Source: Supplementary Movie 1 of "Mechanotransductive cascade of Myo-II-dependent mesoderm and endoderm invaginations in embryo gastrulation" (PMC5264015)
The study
The authors film living Drosophila embryos around the start of gastrulation and test whether mechanical strain on cells affects myosin-II and tissue shape. They compare wild type with embryos lacking snail, or snail and twist, some of them deformed by pulsed magnetic forces.

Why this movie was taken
It is the untreated wild-type reference (stage 6) for those embryos. Green is Spider-GFP (Gilgamesh), which labels cell plasma membranes; red is Myo-II-mCherry (Sqh), the myosin light chain; overlap looks yellow or orange. Spinning-disc imaging, a single panel, described as a partial zoom that shows both single cell apexes and the group of cells. The paper films the ventral side (mesoderm) in this type of experiment; the caption does not state the view. Embryos were not flattened, and operators often re-centred the image, so shifts of field or focus are possible. 100 frames over 606 s, so about 6 s apart if evenly spaced. No clock or scale bar is visible in the frames checked.

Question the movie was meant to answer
How do cell outlines and myosin-II distribution in this tissue behave over time in a normal embryo?

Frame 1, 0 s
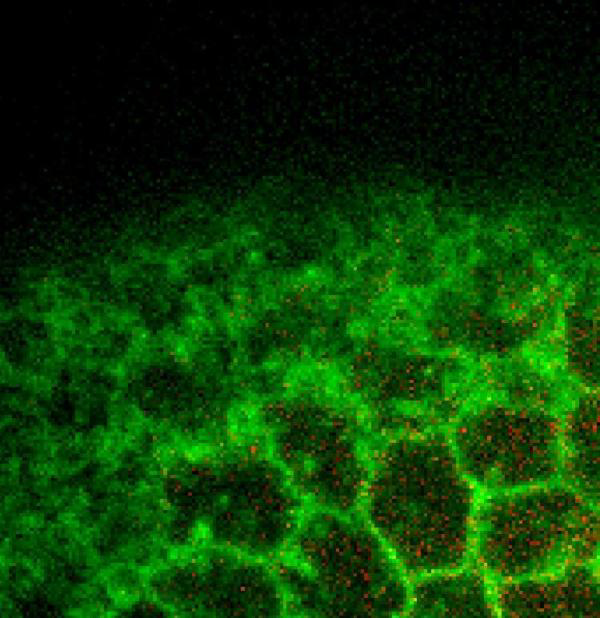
This is the epithelium of an early Drosophila embryo, a single sheet of tall cells made when cellularization wrapped each surface nucleus in membrane. Spider-GFP marks the plasma membranes and Sqh-mCherry marks myosin-II, the motor that pulls on cortical actin. If this is the ventral side, as is likely, these are prospective mesoderm cells. From other work, Twist and Snail act there through Fog signalling, T48 and Rho–Rok to gather myosin in a network across each apex. That network contracts in pulses, adherens junctions carry the tension from cell to cell, and the apices shrink until the sheet folds inward. The study asks whether strain itself helps recruit myosin, and this untreated embryo is the reference.

At present the cells look relaxed. Those cut just below their apices are broad polygons of similar size, with no consistent narrowing along one axis. Myosin-II appears only as sparse specks, close to noise, with slight enrichment along some contacts and no medial apical network. Toward the embryo's curved edge, the plane probably grazes the outermost surface, where Spider-GFP is mottled, as expected for ruffled or villous apical membrane, so weak myosin there cannot be read as absence. One frame cannot show whether pulsing has begun.

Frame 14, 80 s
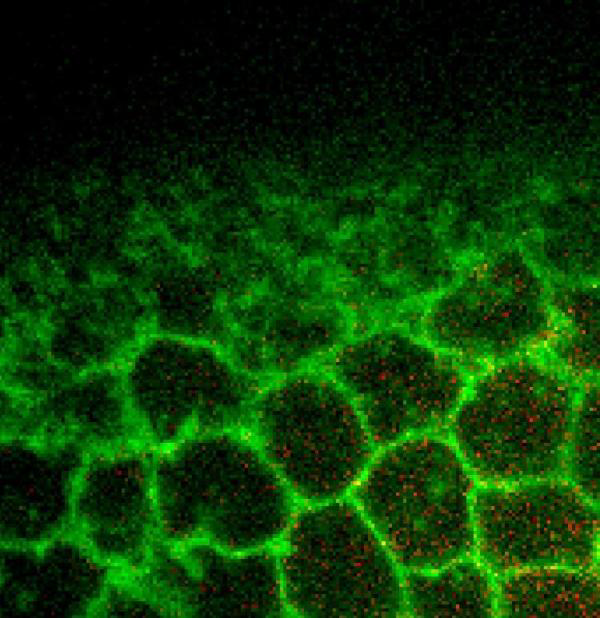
The cells are still holding their apices open, with no sign of constriction. The same neighbours stay in contact, and fully outlined cells keep roughly their size, while those nearer the embryo's curved edge gain crisp, rounded Spider-GFP borders one row after another where there was only mottled membrane. This spreads steadily across the sheet, so most likely the optical section is now cutting lower through dome-shaped apices, because the embryo or focus shifted. A real smoothing of ruffled apical membrane could add to it; in other work, ventral apices flatten just before they constrict. The apparent widening of some cells therefore should not be read as relaxation.

Short membrane spurs persist inside a few outlines, probably apical folds or protrusions. Sqh-mCherry remains scattered, with no medial clusters; a brief brightening on one contact near 37 s does not last. A section below the apical cortex could miss weak medial myosin, but these cells show no sustained pulses or shrinkage yet.

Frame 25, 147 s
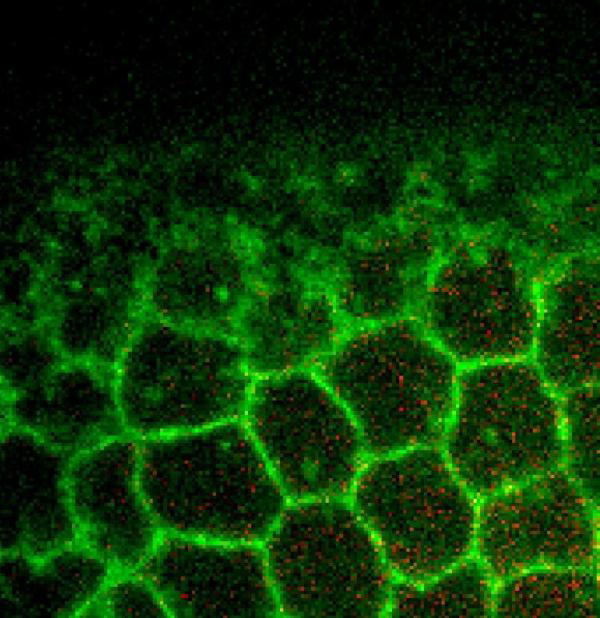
The cells are now meeting along straighter, thinner contacts, and their rounded outlines have become polygonal without their apices shrinking. The change is gradual and clearest between two neighbours near the embryo's left side: a membrane spur disappears by about 104 s, then their thick, wavy border becomes a clean line by 147 s. Neighbours stay the same, and more outlines emerge from the mottled membrane toward the curved edge.

The section has probably moved from the clefts between domed apices, where membrane is cut obliquely, to a level where lateral membranes abut upright. Apical flattening or rising cortical tension could also straighten contacts; shape alone cannot separate these. Small Spider-GFP spots inside some cells come and go, perhaps membrane folds or vesicles.

One side contact of a cell at upper right gathers a distinct patch of Sqh-mCherry by about 116 s, holds it for some 25 s and has lost it by 147 s, so junctions can already recruit myosin briefly. Elsewhere the signal remains speckled, with no medial cluster. The straightening on the left therefore comes without detectable myosin build-up, though myosin above this plane could be missed.

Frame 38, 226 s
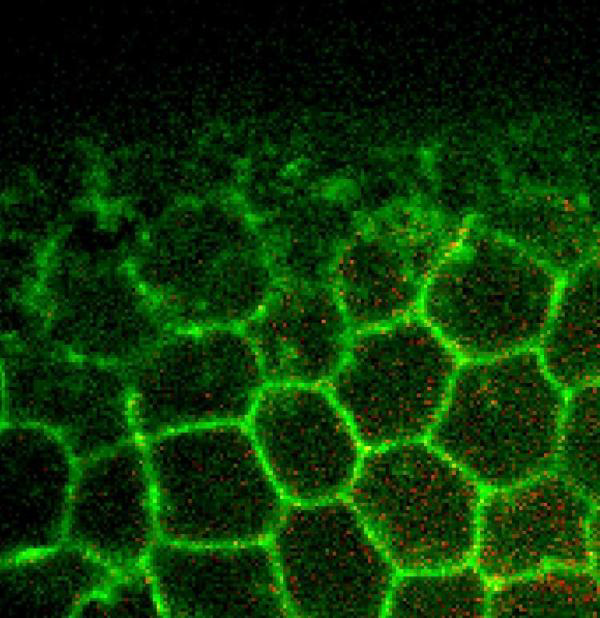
The cells are still holding their apices open and keeping the same neighbours. Some fully outlined cells narrow slightly while adjacent ones widen, so there is no coordinated constriction, only small uneven changes in cross-section.

Toward the curved edge on the left, the cells show their borders reversibly: one cell's side contact fades near 171 s, is continuous by 202 s, then breaks up again by 226 s, while deeper-cut neighbours keep intact outlines. The contact is unlikely to be dissolving and reforming; more likely the rounded apex is moving in and out of the plane through focus drift, embryo tilt or small changes in apical height. This back-and-forth argues against steady apical flattening as the main reason outlines appeared earlier.

Sqh-mCherry speckle stays somewhat denser in cells at the lower right. From about 214 s, one contact near the curved edge at upper right looks richer in myosin, a tentative junctional signal. No persistent medial cluster is detectable.

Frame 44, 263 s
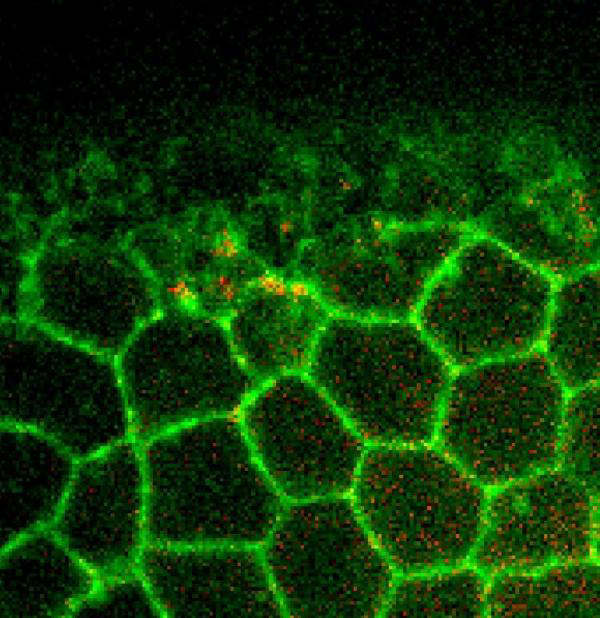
The cells nearest the curved edge have begun to gather myosin-II, the first build-up in this movie that persists and grows. From about 245 s, Sqh-mCherry condenses along the outer contact of one small cell and beside a side contact of its larger neighbour. By 263 s these patches are brighter, and new clusters lie across the neighbour's visible apical surface, which looks narrower as its membranes draw closer. The small cell barely narrows, so myosin assembly probably precedes most of the constriction, as in other ventral furrow studies.

More borders have also become complete on the left, so a focus or tilt change could have brought apical myosin into the plane. But the clusters strengthen over roughly 20 s in a few adjoining cells, favouring real recruitment, probably Rho–Rok driven. Whether strain contributes cannot be told here.

Deeper-cut cells remain open without clusters, though their apical cortex may lie above the section. The junctional myosin suspected at upper right has faded, so it was transient.

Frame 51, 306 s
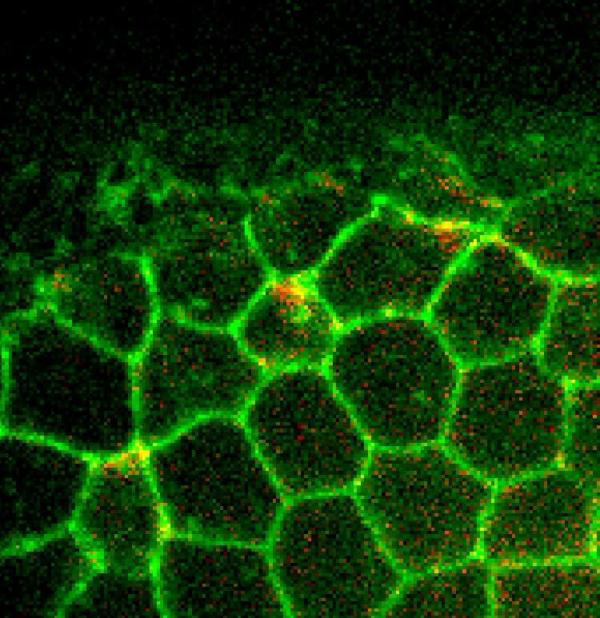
Myosin-II is now assembling in several separate places, but still as patchy, short-lived clusters rather than a stable network across every apex. In the small cell, the Sqh-mCherry strip along its outer contact shortens and gathers by 294 s into one compact patch, which by 306 s extends into the cell beside that contact. This suggests an actomyosin cluster coalescing and pulling toward the junction, yet the cell's outline hardly shrinks.

Its larger neighbour instead loses most of its clusters by 306 s and looks open again, so the narrowing noted at 263 s was not lasting constriction. It may have been a reversible pulse, or an oblique view of a rounded apex.

New myosin appears by 294 s along an outer contact at upper right and at the edge of a small cell at lower left, well inside the sheet, and both persist. The section also shifted between 282 and 294 s, so some of this may be newly exposed rather than newly recruited. Most cells remain broad, with unchanged neighbours.

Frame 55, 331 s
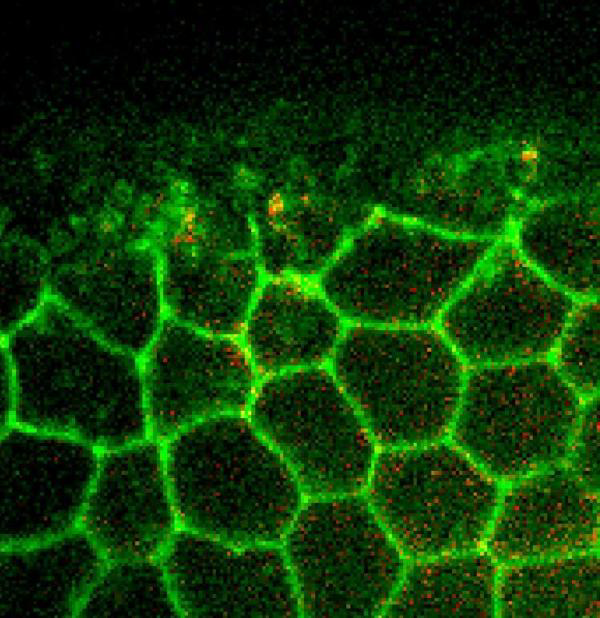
The cells are dismantling the myosin-II clusters they had just built, while others form nearby, so contractility still comes in local bouts. In the small cell, the Sqh-mCherry patch spreads across the visible apex at 312 s, compacts by 318 s and has nearly gone by 331 s. Meanwhile its contact with the left neighbour becomes enriched, and by 331 s a faint cluster lies just inside that neighbour. The neighbour looks slightly narrower, possibly a weak pull, but the small cell regains no less area than it had, so its bout leaves no ratcheted shrinkage.

The patches at upper right and lower left, which I called persistent, fade by 324 s after first collapsing toward vertices. New clusters appear from 318 s in the outermost cells, where the plane grazes the apices. A slightly deeper section could produce this outward shift by missing apical myosin farther in, but the staggered timing suggests genuine turnover contributes, probably pulsed Rho–Rok activity.

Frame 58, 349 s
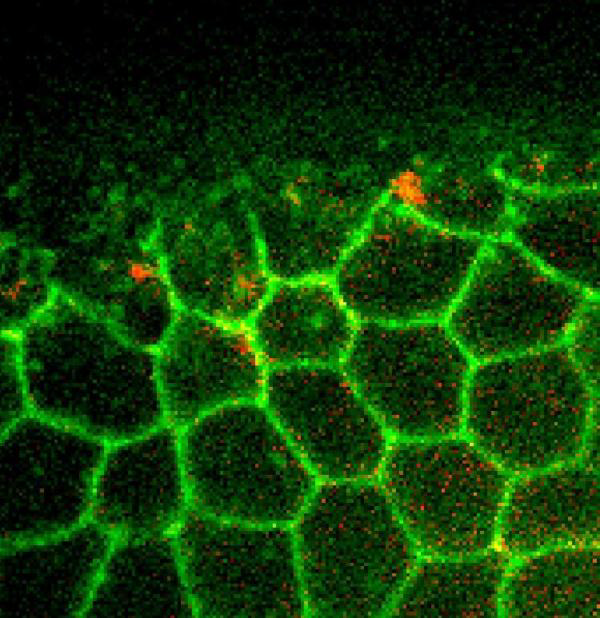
Myosin-II bouts are getting stronger along the outer rows, and in places the myosin condenses from scattered specks into dense foci. In one outermost cell, Sqh-mCherry specks spread across the visible apex at 337 s gather beside a vertex by 343 s and form the brightest patch there by 349 s. Farther left, a faint streak likewise compacts beside a side contact. This is probably actomyosin contracting and collapsing toward its junctional anchors, although a shifting section could also brighten it. Most clusters seen in the outermost cells at 331 s have faded.

The contact between the small cell and its left neighbour stays enriched throughout, and myosin also gathers in the cell just outside it, so activity here is becoming more sustained. The left neighbour is now about a fifth smaller in section than at 312 s and is not rebounding, whereas the small cell shrinks much less. The large cell under the bright patch narrows at its outer end while its inner contact keeps its length, consistent with a local pull or an altered section through its curved apex.

Deeper-cut cells still show no medial myosin, yet two of them, in different places, have each lost about a tenth of their area since 324 s. Narrowing is therefore no longer confined to cells with visible myosin; their contractile apices may lie above this section, or the section may have changed through both.

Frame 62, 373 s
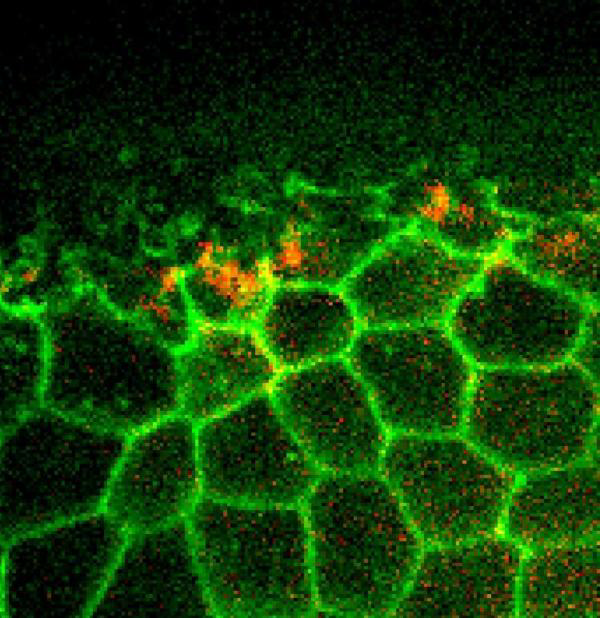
The outermost cells are switching from brief myosin-II bouts to a stronger, more sustained build-up across their apices. In the cell just outside the small cell's left neighbour, faint Sqh-mCherry specks become scattered clusters by 361 s, which merge by 373 s into a thick band reaching its side contact. Its right-hand neighbour follows slightly later, its loose specks thickening by 367 s and compacting by 373 s into a focus near their shared contact. The earlier bright patch also survives this interval, and another cell at upper right starts to gather myosin.

The banded cell narrows modestly as its myosin strengthens. The small cell's left neighbour, with myosin concentrated at its contacts, keeps shrinking and is now about three fifths of its 312 s area, the clearest lasting reduction so far.

The whole sheet has begun to move toward the active edge: deeper rows on the left shift about a sixth of a cell width, those on the right about a tenth. Two deeper cells without medial clusters also lose another tenth of their area. Tension transmitted through junctions could draw the rows outward, but a pull alone would lengthen cells along it, so these cells are probably contracting at apices above the section, or are being recut as the sheet tilts. Such strain might promote further recruitment, though spread between neighbours alone cannot show that.

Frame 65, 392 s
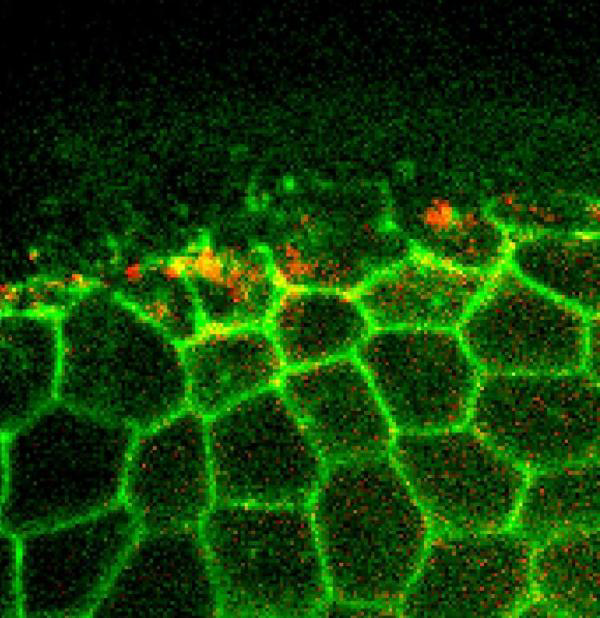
The outermost cells are keeping myosin-II on their apices, but rearranging it rather than steadily adding more. In the banded cell, the Sqh-mCherry band loses inner material by 392 s and concentrates at its outer left corner. Its right neighbour's focus broadens at 380 s, then fades to a remnant beside the inner contact, while the bright patch at upper right rounds into a compact focus. Myosin also spreads as specks through a thin strip of outermost cells on the left, and the banded cell's inner contact becomes enriched.

The banded cell's narrowing has not held: its inner end is wider again, so that link to constriction was weak. The large cell below the compact focus shortens as its outer contact moves inward, mainly by 380 s, with no strong medial cluster. An outer neighbour's pull is unlikely to push it inward, so tilt or a new section through its curved apex probably contributes, as the mottled membrane beyond also recedes.

The deeper rows advance toward the active edge on both sides. A cell just inside the small cell loses roughly a further tenth of its area, mostly by shortening toward that edge, so shape change in this row continues while the outer myosin is only being redistributed.

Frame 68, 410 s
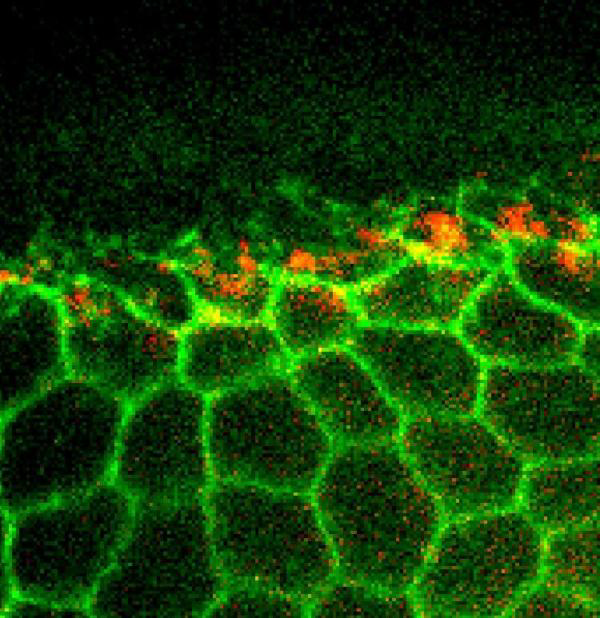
The cells along the curved edge are now moving from scattered bouts to near-simultaneous myosin-II activity. At upper right, the compact focus enlarges and reaches its inner contact by 410 s, while strong clusters appear from 404 s in two neighbours. The banded cell's corner focus breaks up as medial clusters persist, and its right neighbour, nearly cleared at 392 s, rebuilds a focus by 404 s that extends into a band. Myosin therefore still turns over within cells while becoming more continuous across the row.

Recruitment also reaches cells farther in: the small cell gains a patch at its outer right corner and loses about a sixth of its area as it does so, and the large cell on the left gains clusters from 404 s. Spider-GFP haze rises in that large cell too, so its section may simply have reached apical cortex.

Inner rows shift outward together. The cells just inside the active row shorten along that direction while keeping their width; one has lost two fifths of its area since 312 s without medial clusters. Being pulled outward would stretch a cell along the pull, so it does not explain this. Contraction at an apex above the section, mainly across the future fold, is more likely. In other work ventral cells constrict mostly along the dorsal-ventral axis (PMC5440693). Tilt could exaggerate the change.

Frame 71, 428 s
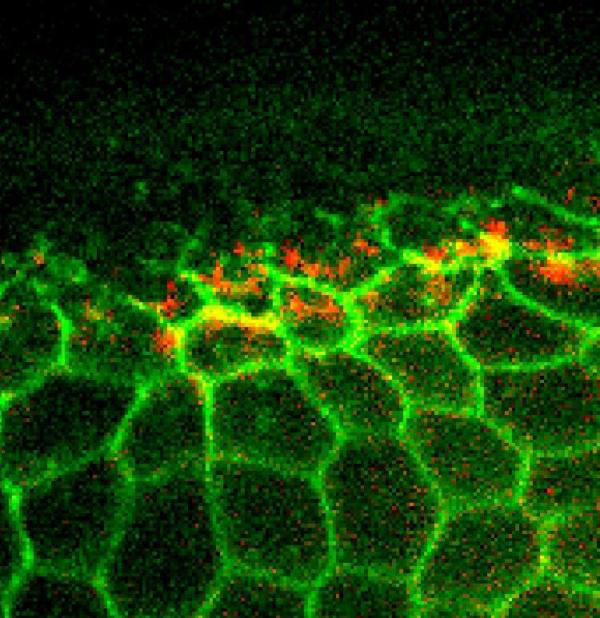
The outer cells are now holding myosin-II on their apices while moving much of it to junctions, and visible build-up is advancing one row inward. The banded cell's Sqh-mCherry strengthens along its inner contact into a continuous line by 428 s, and its visible apex becomes shallower. The small cell's corner patch gives way to clusters across its apex as it goes on shrinking, and the large cell under the upper-right focus gains medial myosin from 416 s. That focus itself breaks up, leaving myosin along the contact below and at a neighbouring vertex.

In the large left cell, one medial cluster fades by 428 s while another compacts against the side contact, consistent with contraction toward an anchor. The little cell outside it gains myosin and narrows.

Inner cells keep moving outward, about three times as far on the left as on the right, and those next to the active row shorten along that direction without visible medial myosin. The active rows may draw them along, but the shortening itself points to contraction above the section or a tilting surface. Because the plane meets apices only near the edge, part of the inward advance of myosin may be apices arriving in the section. New outer outlines at upper right show that the section is changing.

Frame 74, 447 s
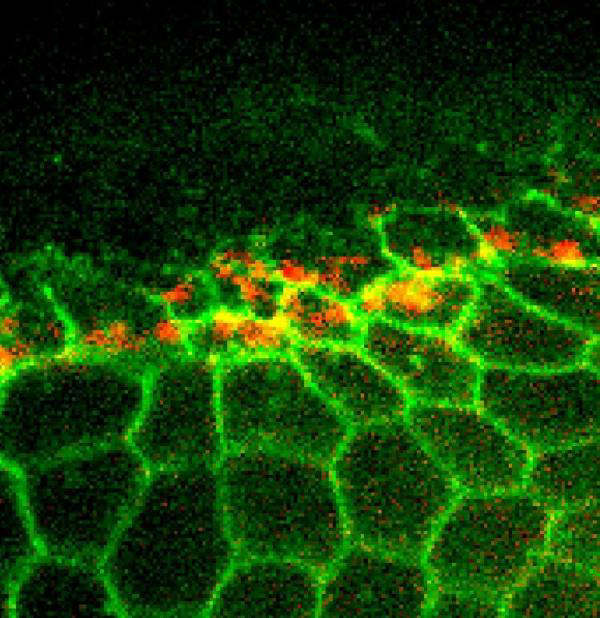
Myosin-II is now linking the active apices into a nearly continuous chain across cells, and the row just inside it keeps constricting as its own apical myosin builds. The small cell's left neighbour gains Sqh-mCherry beneath its contact with the banded cell from 435 s, and by 441 s myosin fills much of its apex. Its inner contact moves toward its nearly stationary outer one, so it becomes visibly shallower, although it had already lost about half its area before this medial myosin arrived. The small cell gives the best match between recruitment and shrinkage: since 410 s its mean myosin has about doubled while its area has fallen by a third.

The large left cell also grows shallower as sparse clusters become a band near its inner contact while its side patch survives. Under the upper-right focus, the large cell's medial clusters merge into a broad mass.

On the left, the mottled membrane beyond the belt has drawn back by about half a cell width since 373 s while deeper cells have moved outward by a similar distance. Whole-embryo drift would carry both the same way, so the surface between them is probably starting to sink out of the section as its apices contract. Strain-induced recruitment is possible but cannot be separated here from the developmental programme.

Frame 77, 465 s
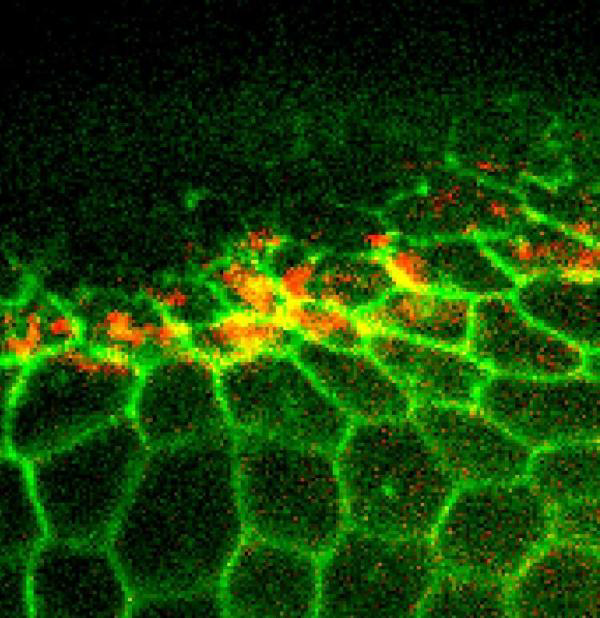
The active cells are redistributing myosin-II between and within apices while the build-up still advances inward. Under the upper-right focus, the large cell's broad medial mass thins to diffuse Sqh-mCherry by 465 s, without clear shrinkage. Over the same seconds, its outer neighbour's small cluster expands along the shared contact at 453 s, then gathers against a side contact by 459 s and stays there. This is consistent with one apical pulse dissolving as another coalesces at a junction, but newly outlined outer cells show the section is shifting too, so some of the fade may be lost focus.

On the left, medial clusters strengthen between side contacts, and from 453 s a thin myosin strip appears just inside the outer contact of a previously bare, deeper-cut cell. Recruitment thus reaches another row. The small cell becomes shallower as myosin persists, whereas its left neighbour gains no further shrinkage. Inner cells keep moving toward the dense myosin, on the right about half as far as on the left, while the surface beyond the belt stays withdrawn from the section. This uneven convergence suggests transmitted pull and local sinking rather than drift of the whole embryo.

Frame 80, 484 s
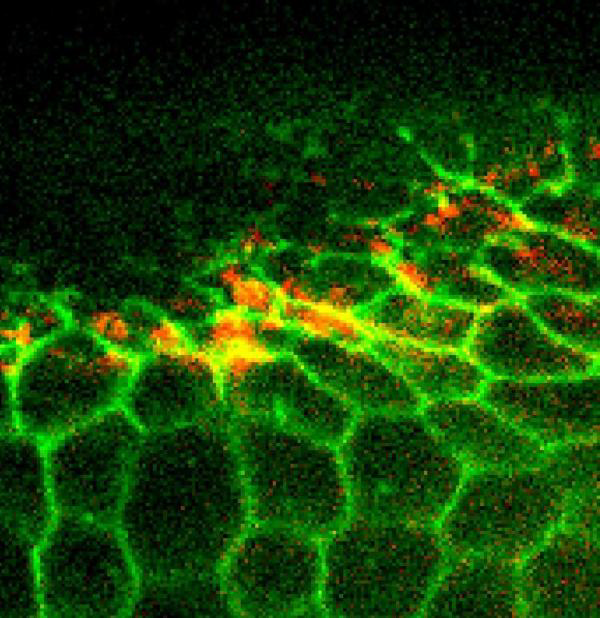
The most active cells are condensing their myosin-II into tighter masses at apices and junctions. The small cell's left neighbour resumes narrowing: its broad Sqh-mCherry sheet contracts sideways by 471 s, and by 484 s the myosin reaches the vertex below while the side contacts crowd together. The small cell flattens more gradually, its clusters joining into a streak continuous with myosin along the adjoining contact to the right by 484 s, as expected if tension aligns actomyosin between cells. Just outside it, a neighbour's focus largely disperses, so turnover continues.

In the large left cell, myosin splits into two compact clusters, one against a side contact. The deeper-cut cell inside it loses its continuous strip, and the remnant gathers near one outer vertex; this cell bulges outward instead of shrinking, so its recruitment is not yet constriction. An outward pull by active neighbours is plausible. However, blurred deeper contacts near the dense myosin and newly outlined myosin-bearing cells at upper right suggest that tilt or local bending also changes the section.

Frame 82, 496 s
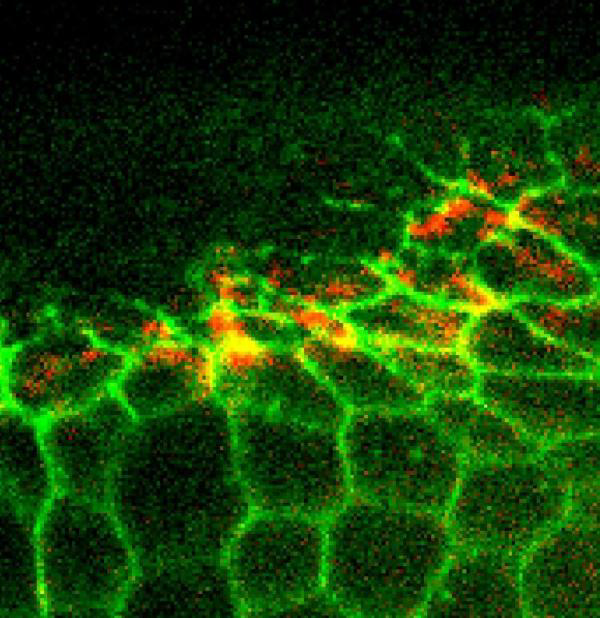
The innermost row to recruit myosin-II is now building its own apical network, which corrects my impression at 484 s that recruitment there had retreated to a remnant. In the deeper-cut cell that had been bulging outward, Sqh-mCherry spreads into a diagonal medial streak by 490 s and gathers into a looser cluster by 496 s. The previously clear cell to its right gains a band beneath its outer contact and along the side contact facing the dense central mass. Both become slightly shallower as their inner contacts move outward, an early sign of constriction, though tilt could contribute.

Just outside them, the large left cell's cluster at its side contact fades, so recruitment inside coincides with turnover outside. The small cell's streak breaks into two foci, so the cross-cell alignment was short-lived. At upper right, an outermost cell's clusters fuse into a thick apical band, while a nearby vertex gains myosin as another junctional focus weakens. Deeper rows lack visible medial myosin, but their cells are typically about a quarter shorter toward the edge than before activity began, with less change in width. Strain-triggered or programmed recruitment would both fit this inward spread.

